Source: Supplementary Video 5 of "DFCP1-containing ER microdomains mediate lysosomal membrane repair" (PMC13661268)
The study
The authors damage lysosomes in cultured human cells, mainly with the compound LLOMe, film fluorescent probes and proteins live, and test how the lipid PI3P, the enzymes that make it and ER proteins take part in the response.

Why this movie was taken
It is a drug test of the PI3P probe under basal conditions, without LLOMe according to the text. U2OS cells transiently express GFP-ER-FYVE-WDFY1, a GFP probe that combines a PI3P-binding FYVE domain with an ER-targeting domain, so that low PI3P levels on ER membranes can be detected. Cells are treated with SAR405, a specific inhibitor of the PI3-kinase PIK3C3/VPS34; its dose and the exact moment of addition are not given in the caption. One panel, one channel, shown in inverted grey (darker means more probe signal). DeltaVision OMX V4 microscope, one image every 20 s for 30 min; clock printed at top left, read as min:s. Scale bar 5 µm.

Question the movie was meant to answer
Does inhibiting PIK3C3 affect the amount or distribution of the PI3P probe signal in the cell, and if so, how and when?

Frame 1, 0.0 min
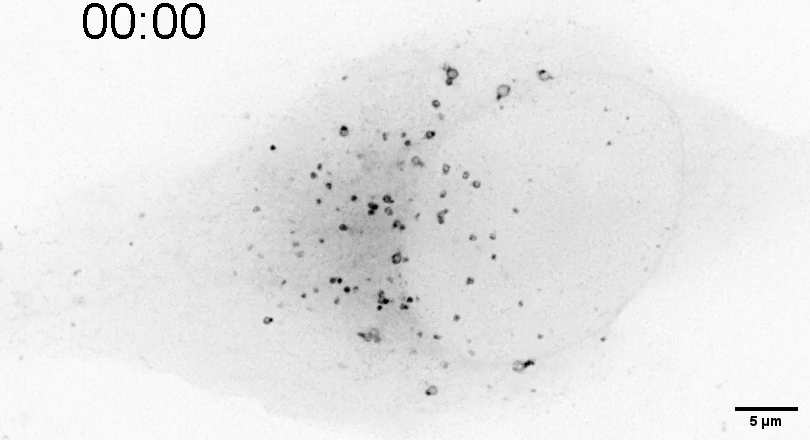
In this U2OS cell, the probe concentrates at many discrete sites, consistent with a standing basal pool of PI3P. PIK3C3/VPS34 makes this lipid by phosphorylating phosphatidylinositol, mainly on early endosomes, where it recruits FYVE-domain proteins that drive fusion and sorting. Phosphatases of the myotubularin family and conversion to PI(3,5)P2 by PIKfyve continually remove it, so the pool lasts only while synthesis keeps pace. SAR405 should block that synthesis, testing how much of the probe's localization depends on PIK3C3 and how fast it is lost.

Dozens of puncta and small rings, up to about 1 µm across, cluster beside the nucleus, with fewer farther out. The rings show probe at the limiting membrane of vesicles, probably endosomes, and several carry a denser cap or bud, which could be a PI3P-rich subdomain, an adjoining vesicle or an ER contact. Because the probe also carries an ER-targeting domain, it might bind endosomal PI3P across a contact or sit on the vesicle directly; one channel cannot separate these. A faint nuclear rim and perinuclear haze fit a weaker ER-associated fraction, but no clear ER network stands out. The cell looks intact, and with the time of drug addition unknown, this is a starting state rather than a proven pre-drug baseline.

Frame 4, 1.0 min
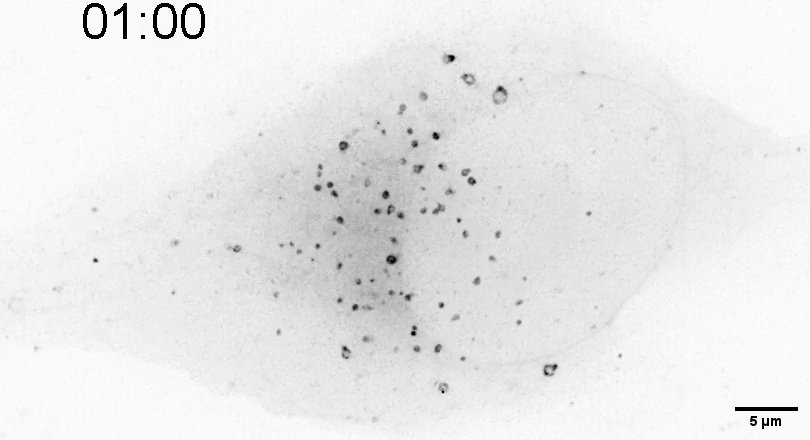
The PI3P pool is still largely intact after this first minute. Dozens of vesicles keep their probe-rich membranes, and the nuclear rim and perinuclear haze hold steady. FYVE domains generally exchange on and off membranes within seconds to tens of seconds, so lasting probe probably means lasting PI3P. Either SAR405 has not yet acted, or turnover has not yet drained the pool. A tight group of puncta beside the nucleus has thinned, but these vesicles are moving, so dispersal or a shift in focus could explain it.

Traffic also continues. A ring beside the lower nuclear margin travels about 2 µm in a few steps, probably carried by microtubule motors, while others merely jiggle. At the opposite nuclear margin two rings approach each other by 0:40, and which of them becomes the large ring seen there at 1:00 cannot be told at this frame rate. Two abutting rings below the perinuclear cluster look like one body by 0:40, which could be endosome fusion or simple overlap. The probe moves with its vesicles, but this does not settle where it sits, because in other cells ER contacts can follow moving endosomes.

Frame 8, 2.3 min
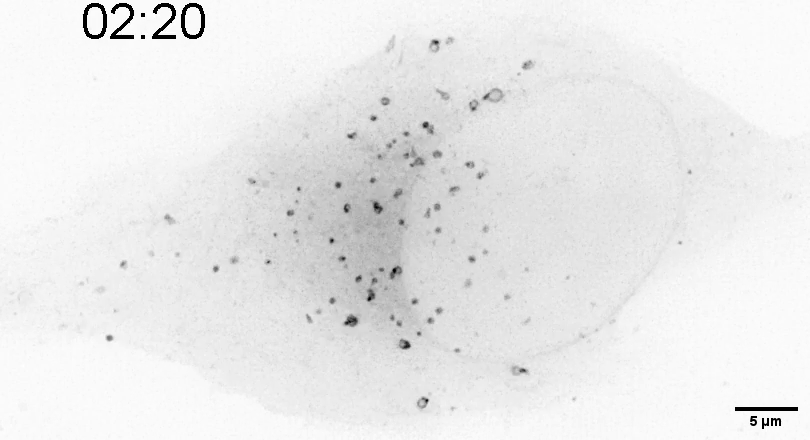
PIK3C3-made PI3P still holds the probe on about a hundred endosome-like vesicles, and their fading in this interval is not good evidence that the pool is draining. The large ring at the nuclear margin stays traceable, yet its dark wall and caps thin to a paler outline by 2:20, and several small vesicles over the nucleus also look fainter. Summed over the cell, the vesicle signal drops by about a fifth between 1:00 and 2:20, mostly in the last 40 s, while the haze hardly changes. Other vesicles remain dark, and the nucleus's edge stands out more sharply against the haze at the same moment, so a small focus shift probably explains much of the fading. Loss of some PI3P is possible but not separable from this.

Vesicle encounters continue, so membrane traffic has not stalled. Below the perinuclear haze, two separate rings at 1:20 touch by 1:40 and form one compact, dense body by 2:20. This fits docking and perhaps fusion, which FYVE proteins such as EEA1 promote in other work, but overlap is not excluded.

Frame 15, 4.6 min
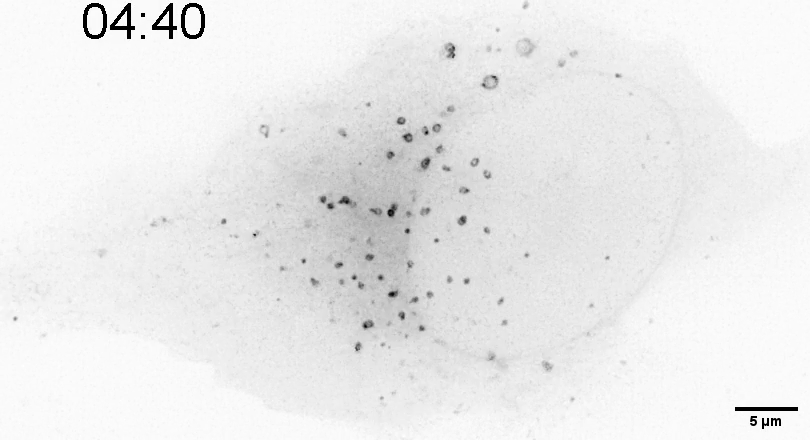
PIK3C3-made PI3P is still holding the probe on the endosome-like vesicles, so there is no convincing drug response by 4:40. Roughly a hundred rings and dense puncta persist beside and over the nucleus with no downward trend in number, and the haze pales only slowly, as bleaching would do. The large ring at the nuclear margin has a darker wall again by 2:40 and then fluctuates from frame to frame without steadily fading, which fits movement through the focal plane. Puncta in the cell's long extension look sparser and paler, but they come and go between frames, so movement out of focus is as likely as PI3P loss.

Vesicle traffic continues. Several vesicles gather into a short row running toward the nucleus from 4:20, perhaps along a shared microtubule. Where the compact body sat below the haze, two rings are apparent at 2:40 and 3:00, abut again by 3:20, and form a single dense body from 4:20. The first encounter was therefore contact or overlap rather than completed fusion; whether the second one ends in fusion is not resolved.

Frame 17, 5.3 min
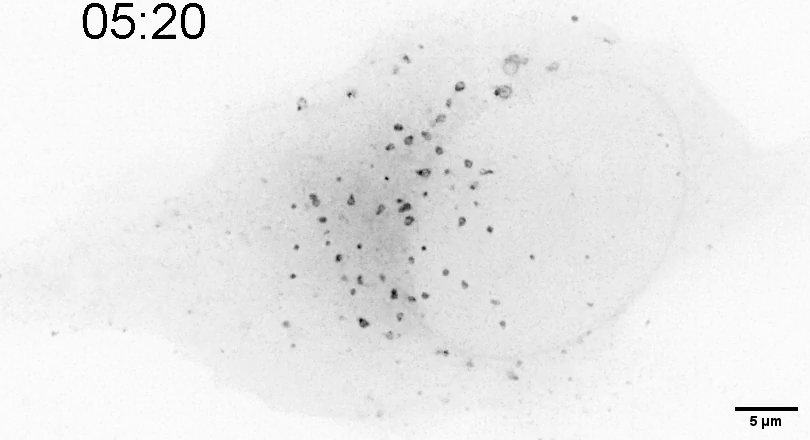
PIK3C3-made PI3P still holds the probe on dozens of endosome-like vesicles, so no SAR405 response is evident by 5:20. The rings keep dark walls beside and over the nucleus, and the haze and nuclear rim do not visibly gain probe, as might be expected if it were being released to the ER or cytosol. The cell's long extension remains sparse in labelled vesicles, but that alone does not show lipid loss.

The vesicles remain highly mobile. The row leading toward the nucleus loosens by 5:20, with some members spreading out and a few bunching at the nuclear edge, so it was a passing alignment. The large ring at the nuclear margin and a paler ring nearby close from about 4 to 2.3 µm apart without touching. Some vesicles now have pointed tails, and a short thin strand lies over the nucleus. These could be endosomal sorting tubules, which form on PI3P-bearing membranes in other work, but motion during exposure or adjoining vesicles could look similar.

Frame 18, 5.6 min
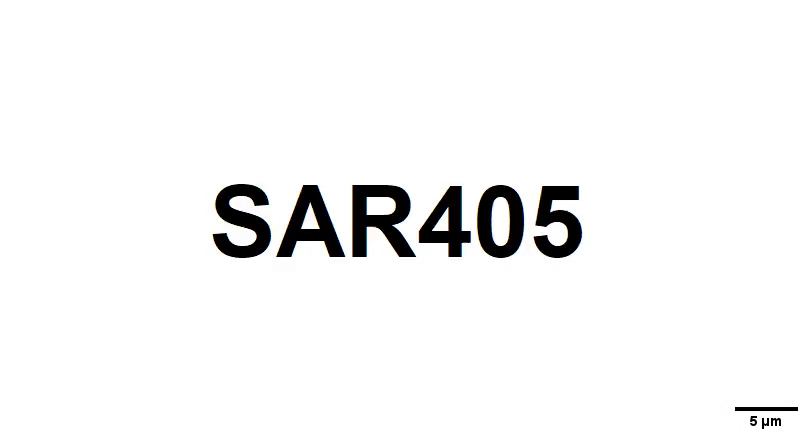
The cell itself is not shown here: an inserted "SAR405" card replaces the image, so the vanished vesicles are not PI3P loss. The card most likely marks drug addition just after 5:20; the paper's movie of the same probe uses an "LLOMe" card in the same way. Everything so far would then be the untreated baseline, in which the probe stays on about a hundred moving vesicles and basal PI3P is held near steady state while PIK3C3 works normally. The perinuclear haze loses only about 15% over these five minutes, a slow decline that looks like bleaching.

From here, SAR405 should compete with ATP in PIK3C3's catalytic site and stop new PI3P synthesis, leaving phosphatases and PIKfyve to drain what remains. If the vesicle pool depends on PIK3C3, the probe should leave the rings and puncta, perhaps raising the diffuse or ER-associated signal. How fast it leaves would reflect drug entry as well as lipid turnover.

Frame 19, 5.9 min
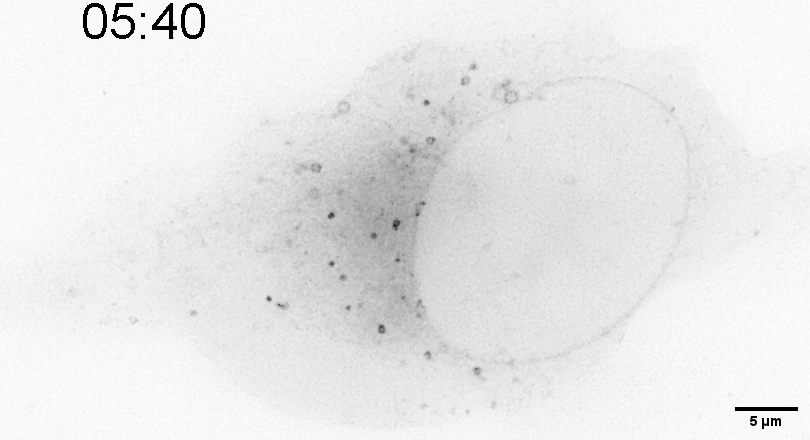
PIK3C3-made PI3P still holds the probe on part of the vesicle population just after the presumed SAR405 addition, but the pool is probably already shrinking. About 20 clear puncta and small rings remain, roughly a third of the clear ones at 5:20, mostly in the perinuclear haze. Some keep dense walls or caps, while the larger rings near the upper nuclear margin and in the outer cytoplasm have pale outlines. The region over the nucleus, where some 20 labelled vesicles lay before the card, now holds only a few faint spots.

Blocked synthesis with continuing PI3P turnover could produce this uneven loss, with vesicles that held more lipid or turn it over more slowly keeping probe longer. The clock advances only 20 s from 5:20, but that is not too fast in principle: another PIK3C3 inhibitor halved the activity of the PI3P-dependent kinase SGK3 within 15 s [PMC4209782]. The focal plane has also moved, however. The nuclear rim is thin and crisper than before, which suits a plane through mid-nucleus and would hide vesicles above or below it. At the same time the haze, the nuclear area and the lower cytoplasm become roughly a fifth denser, while the upper cytoplasm does not. This could include probe released from vesicles, but the focus change could produce it too. Continued loss in the next frames would favour PI3P depletion.

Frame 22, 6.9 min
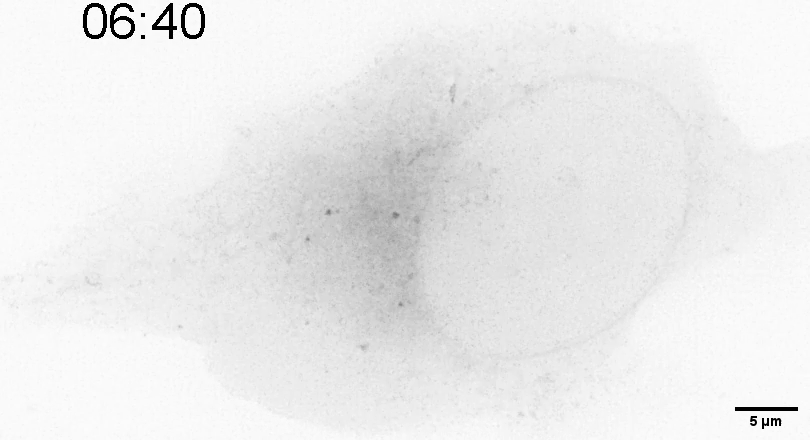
PIK3C3-made PI3P is now draining from the endosome-like vesicles, as expected if SAR405 stops synthesis while phosphatases and PIKfyve keep consuming the lipid. From about 20 clear puncta and rings at 5:40, the cell keeps roughly half, mostly paler, at 6:00, one dense spot with faint specks at 6:20, and a few weak dots at 6:40. Focus does not explain this. The nuclear rim stays equally crisp from 5:40 through 6:20 while the vesicles fade. At 6:40 it softens to its pre-drug look and grain reappears over the nucleus, so the focal plane seems to have returned close to where it was before the card, yet the vesicles seen there before do not come back. In other U2OS cells a different PIK3C3 inhibitor clears a FYVE probe from endosomes on the same scale, clearly within 1 min and almost fully within 2 [PMC4209782].

A ring near the upper cell margin seems to persist as an ever paler outline, suggesting that the vesicle loses probe rather than disappearing. A compact pair beside the nucleus stays dense longest, perhaps because it held more PI3P. The haze's brief gain is gone by 6:40, when it is back near the slow decline it followed before the drug. That rules out general bleaching as the reason for the vesicle loss, and it leaves no lasting gain; released probe may be spread too thinly through ER or cytosol to see.

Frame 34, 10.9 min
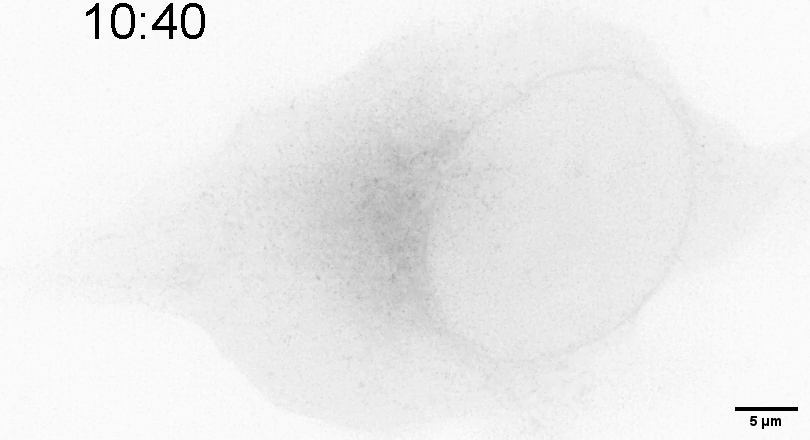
The PI3P pool on endosome-like vesicles has now run down to near the detection limit and stays there, as expected if PIK3C3 makes nearly all of the PI3P that this probe can detect. The last dense puncta beside the nucleus dwindle to one or two at 7:20 and a faint trace at 8:00. After that only weak, mostly transient specks appear, with no recovery through 10:40. Most of the loss thus took about a minute after the presumed addition, with a slower tail of little more than one.

The nuclear rim and the grain over the nucleus look much as they did before the drug, while the vesicles stay unlabelled, so the plane of focus is not what hides them. A faint ring or patch over the nucleus, ring-shaped until about 8:00, keeps its place through the whole interval as the vesicles disappear. It is therefore more likely a fixed part of the nucleus, such as a fold of its envelope, than an endosome losing PI3P. The vesicles themselves may persist unseen without probe. The cell stays spread, and the perinuclear haze and rim remain, probably ER-targeted or unbound probe that does not need PI3P. The haze keeps paling at the slow pre-drug rate of about 3% per minute and never darkens, so where the released probe went is unresolved.

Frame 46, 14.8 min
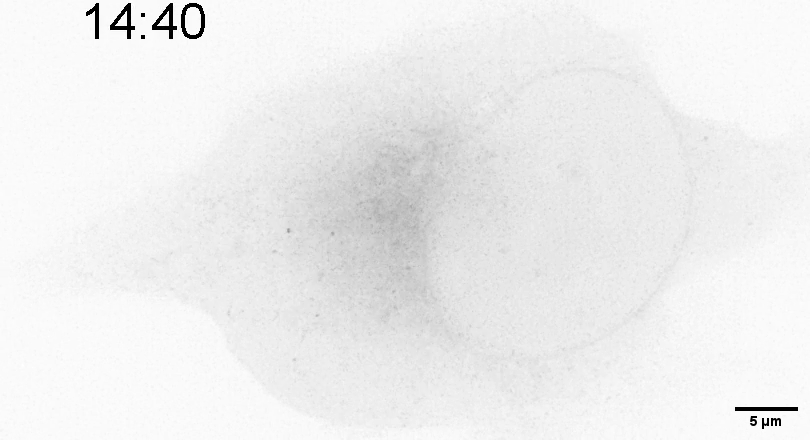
With PIK3C3 presumably still blocked, the cell does not rebuild its vesicular PI3P pool: no probe-lined rings or clustered puncta return by 14:40, about nine minutes after the SAR405 card. Any other source of PI3P, such as class II PI3-kinases, is therefore too weak here to restore detectable labelling of the endosome-like vesicles. It need not be absent: in Vps34-knockout mouse fibroblasts about 35% of PI3P remained, much of it missed by a weaker FYVE probe [PMC3789715].

A few tiny isolated dots do stand out. One beside the perinuclear haze can be followed from about 10:40 to 12:20 while moving only about 1 µm, and several appear by 14:00, at least one of which holds its place to 14:40, where another is quite dense. They are far fewer and smaller than the original vesicles. Their persistence suggests real particles, which could be residual PI3P sites, probe aggregates or degradative compartments, so they are not evidence of recovery.

The haze and faint nuclear rim persist, the haze paling by about a tenth, as continued bleaching would do. This supports a probe fraction that does not need PI3P, probably ER-targeted or unbound. The cell remains spread with only small edge movements, so gross cell damage does not explain the lost vesicle signal.

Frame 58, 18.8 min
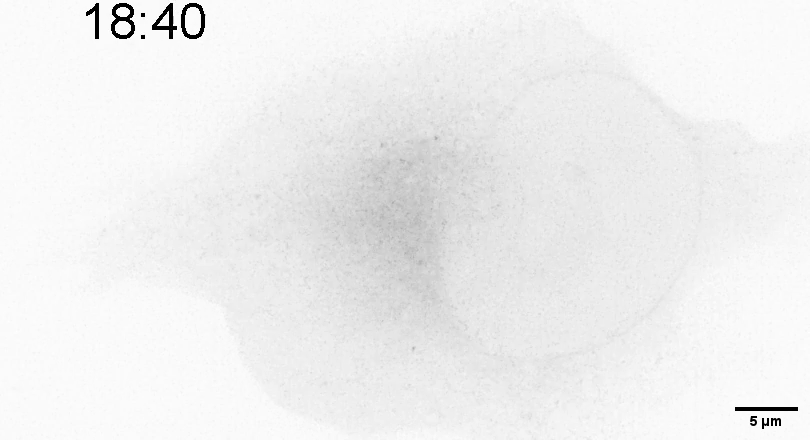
The cell still does not rebuild its vesicular PI3P pool by 18:40, about 13 minutes after the SAR405 card. No probe-lined rings or clustered puncta return, so the block is sustained and no slower compensating PI3P source becomes detectable on the endosome-like vesicles.

The few isolated dots behave as slow particles as well as brief flashes. One at the nuclear edge of the haze stays within about 1 µm from 14:40 to about 17:20, and one in the outer cytoplasm persists from 14:40 to 15:40; a very dense dot at 15:20 is seen only once at that strength. None grows or multiplies. A short, broken, very dense streak beside the perinuclear haze appears only at 18:00. It could be a fast particle or a detector event, so I would not read it as a new PI3P-bearing tubule.

The haze and thin nuclear rim remain, with no gain of probe: the haze pales by about a sixth, in keeping with bleaching of a PI3P-independent fraction. The tapering extension draws in by about 3 µm, though fading of its faint tip could exaggerate this, and the nucleus shifts about 1 µm away from it. These may be ordinary shape changes in a living cell; the movie does not tie them to PI3P loss.

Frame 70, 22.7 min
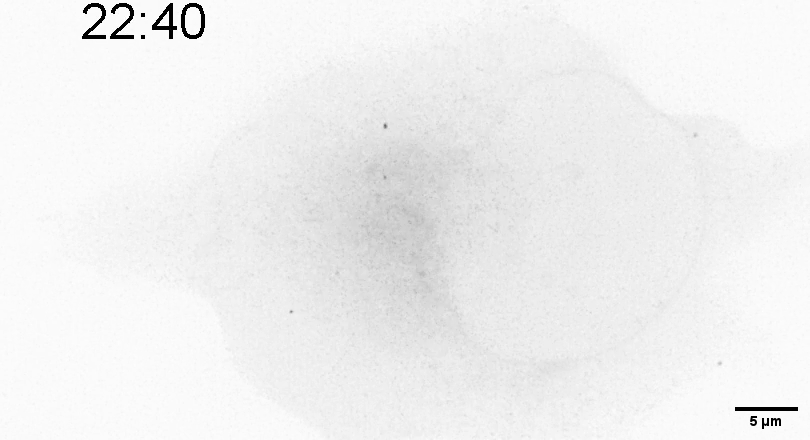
PIK3C3 still appears blocked, and the cell has not rebuilt its vesicular PI3P pool about 17 minutes after the SAR405 card: no probe-lined rings or clustered puncta return by 22:40. The low level is thus a sustained new state, with no compensating PI3P source detectable.

Some of the remaining dots persist: one below the haze, near the nucleus, holds almost the same place from 18:40 to 21:20, drifting about 1 µm, and another at the nuclear edge of the haze stays from about 19:40 onward. Such slow particles could be probe aggregates, degradative compartments or a little residual PI3P. Others, including the very dense dot at 22:40, appear abruptly, and together they show no recovery trend.

The haze and nuclear rim persist, the haze about a tenth paler, consistent with a PI3P-independent probe fraction and bleaching. The tapering extension stops drawing in and its broad edge reaches out again by no more than 1–2 µm, with a thin process now projecting from its upper side. This is ordinary edge movement in a living cell.

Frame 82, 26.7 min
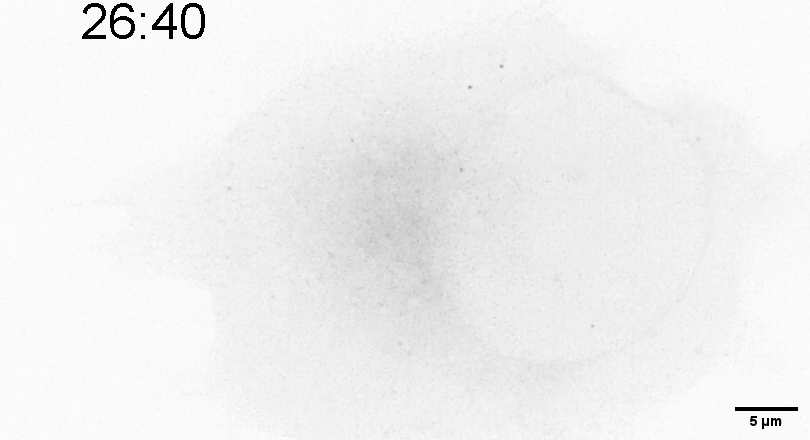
PIK3C3 appears still blocked about 21 minutes after the SAR405 card, and the vesicular PI3P pool stays near the detection limit: no probe-lined rings or clustered puncta return by 26:40. If PI3P synthesis had resumed, the endosome-like vesicles should have relabelled.

The remaining dots are traceable particles. The very dense one above the haze moves just over 1 µm and weakens by 23:40. One in the outer cytoplasm below the haze stays nearly in place from 22:40 to 24:40, and another drifts about 3 µm from the base of the extension toward the perinuclear region between 24:00 and 26:00, then pauses. A few beside the upper nucleus persist from 26:00 to 26:40. These are probably real particles rather than detector noise, perhaps probe aggregates, degradative compartments or small PI3P remnants, but they remain too few to indicate recovery.

The haze and nuclear rim persist, the haze about a tenth paler, as a PI3P-independent fraction undergoing bleaching would be. The extension draws in and its tip narrows to a thin, forked end, probably ordinary edge retraction.

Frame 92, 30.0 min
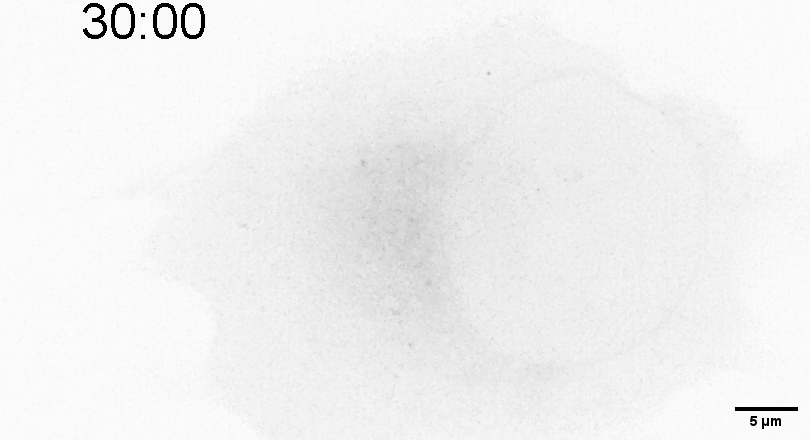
PIK3C3 still appears blocked when the movie ends, about 24 minutes after the SAR405 card, and the cell has not rebuilt its vesicular PI3P pool: no probe-lined rings or clustered puncta return by 30:00. One dot near the base of the extension stays within about 0.6 µm from 26:40 to 28:20, then fades or leaves focus. Others appear briefly, so these remnants show no recovery trend.

The haze and nuclear rim persist, and the extension recedes by about 2 µm around its thin tip, as a living cell's edge may do.

Overall, about a hundred labelled vesicles lost their probe mostly within about a minute of the presumed addition, then stayed unlabelled. This supports PIK3C3 as the main source of basal vesicular PI3P, under rapid turnover. The movie does not establish PI3P loss or presence on the ER itself: the haze fell to about half between 5:20 and 30:00, but steadily, at the same rate of about 3% per minute as before the drug, which fits bleaching. Adding liquid is an unlikely cause of the vesicle loss, because in the paper's LLOMe movie the same probe stays on its vesicles through a similar addition, with only a temporary dip. One cell, without a vehicle control or washout, still cannot fully exclude an effect of addition or prove reversibility.

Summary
PIK3C3/VPS34 makes PI3P, mainly on endosomes, while phosphatases and conversion to PI(3,5)P2 remove it, so the labelled pool reflects a balance between the two. From 0:00 to 5:20 this U2OS cell holds that balance: about a hundred puncta and small rings, probably endosomes, carry the probe as they move, meet and separate around the nucleus. A "SAR405" card after 5:20 most likely marks drug addition. At 5:40 about 20 clear vesicles remain of some 60, by 6:40 only a few weak dots, and by about 8:00 the pool is near the detection limit. Continued PI3P removal without synthesis explains this best, with the FYVE domain releasing as its lipid disappears; another PIK3C3 inhibitor clears a FYVE probe from U2OS endosomes almost fully within 2 min [PMC4209782]. No labelled vesicle population returns by 30:00, although sparse dots come and go. The perinuclear haze and nuclear rim outlast the vesicle signal. The haze falls to about half by 30:00, but at the same steady rate as before the drug, as bleaching would do, so it probably reflects ER-targeted or unbound probe. The cell stays spread, while its extension draws in by several micrometres.

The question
Yes for the vesicular signal: after the presumed SAR405 addition, the probe leaves the puncta and rings, mostly within about a minute of clock time and almost fully within two to three, and stays off for the remaining 22 minutes. The steady frames from 0:00 to 5:20, the decline from 5:40 to 6:40 and the sustained absence at 18:40 and 30:00 show this. The focal plane shifts from 5:40 to 6:20, when haze and nucleus also look briefly denser, but it is back near its earlier position from 6:40 with the vesicles still missing. The movie answers the whole question only partly. It does not show PI3P loss from the ER, because the haze does not fall in step, and it shows no lasting gain that would reveal where the released probe went. Exact kinetics are uncertain if the clock omits a pause. One cell without vehicle control cannot exclude an effect of addition, although the paper's LLOMe movie, with the same probe and a similar addition, keeps its labelled vesicles.

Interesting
First, vesicles lose probe unevenly: at 5:40–7:20 a few compact puncta beside the nucleus outlast most rings. They may hold more PI3P or turn it over more slowly. Confidence is moderate, since focus and movement contribute. Tracking vesicles in 3D with Rab5, Rab7 and MTMR markers would test this.

Second, before the drug several rings carry a dense cap or bud, as at 0:00. This could be a PI3P-rich subdomain, an attached vesicle or an ER contact that the ER-targeted probe favours. The caps are clear, but their identity is not. Comparing a FYVE probe lacking the ER domain, alongside ER and endosome markers, would separate these.

Third, sparse dots persist or drift after the vesicles lose probe, some traceable for minutes (10:40–12:20, 18:40–21:20, 22:40–24:40). They could be aggregates, degradative compartments or drug-resistant PI3P. That some are real particles is likely; their nature is a guess. PI3P made without Vps34 exists in mouse fibroblasts and is best seen with a higher-affinity probe [PMC3789715]. A PI3P-binding-dead probe, LAMP1 labelling and class II PI3-kinase knockdown would help.

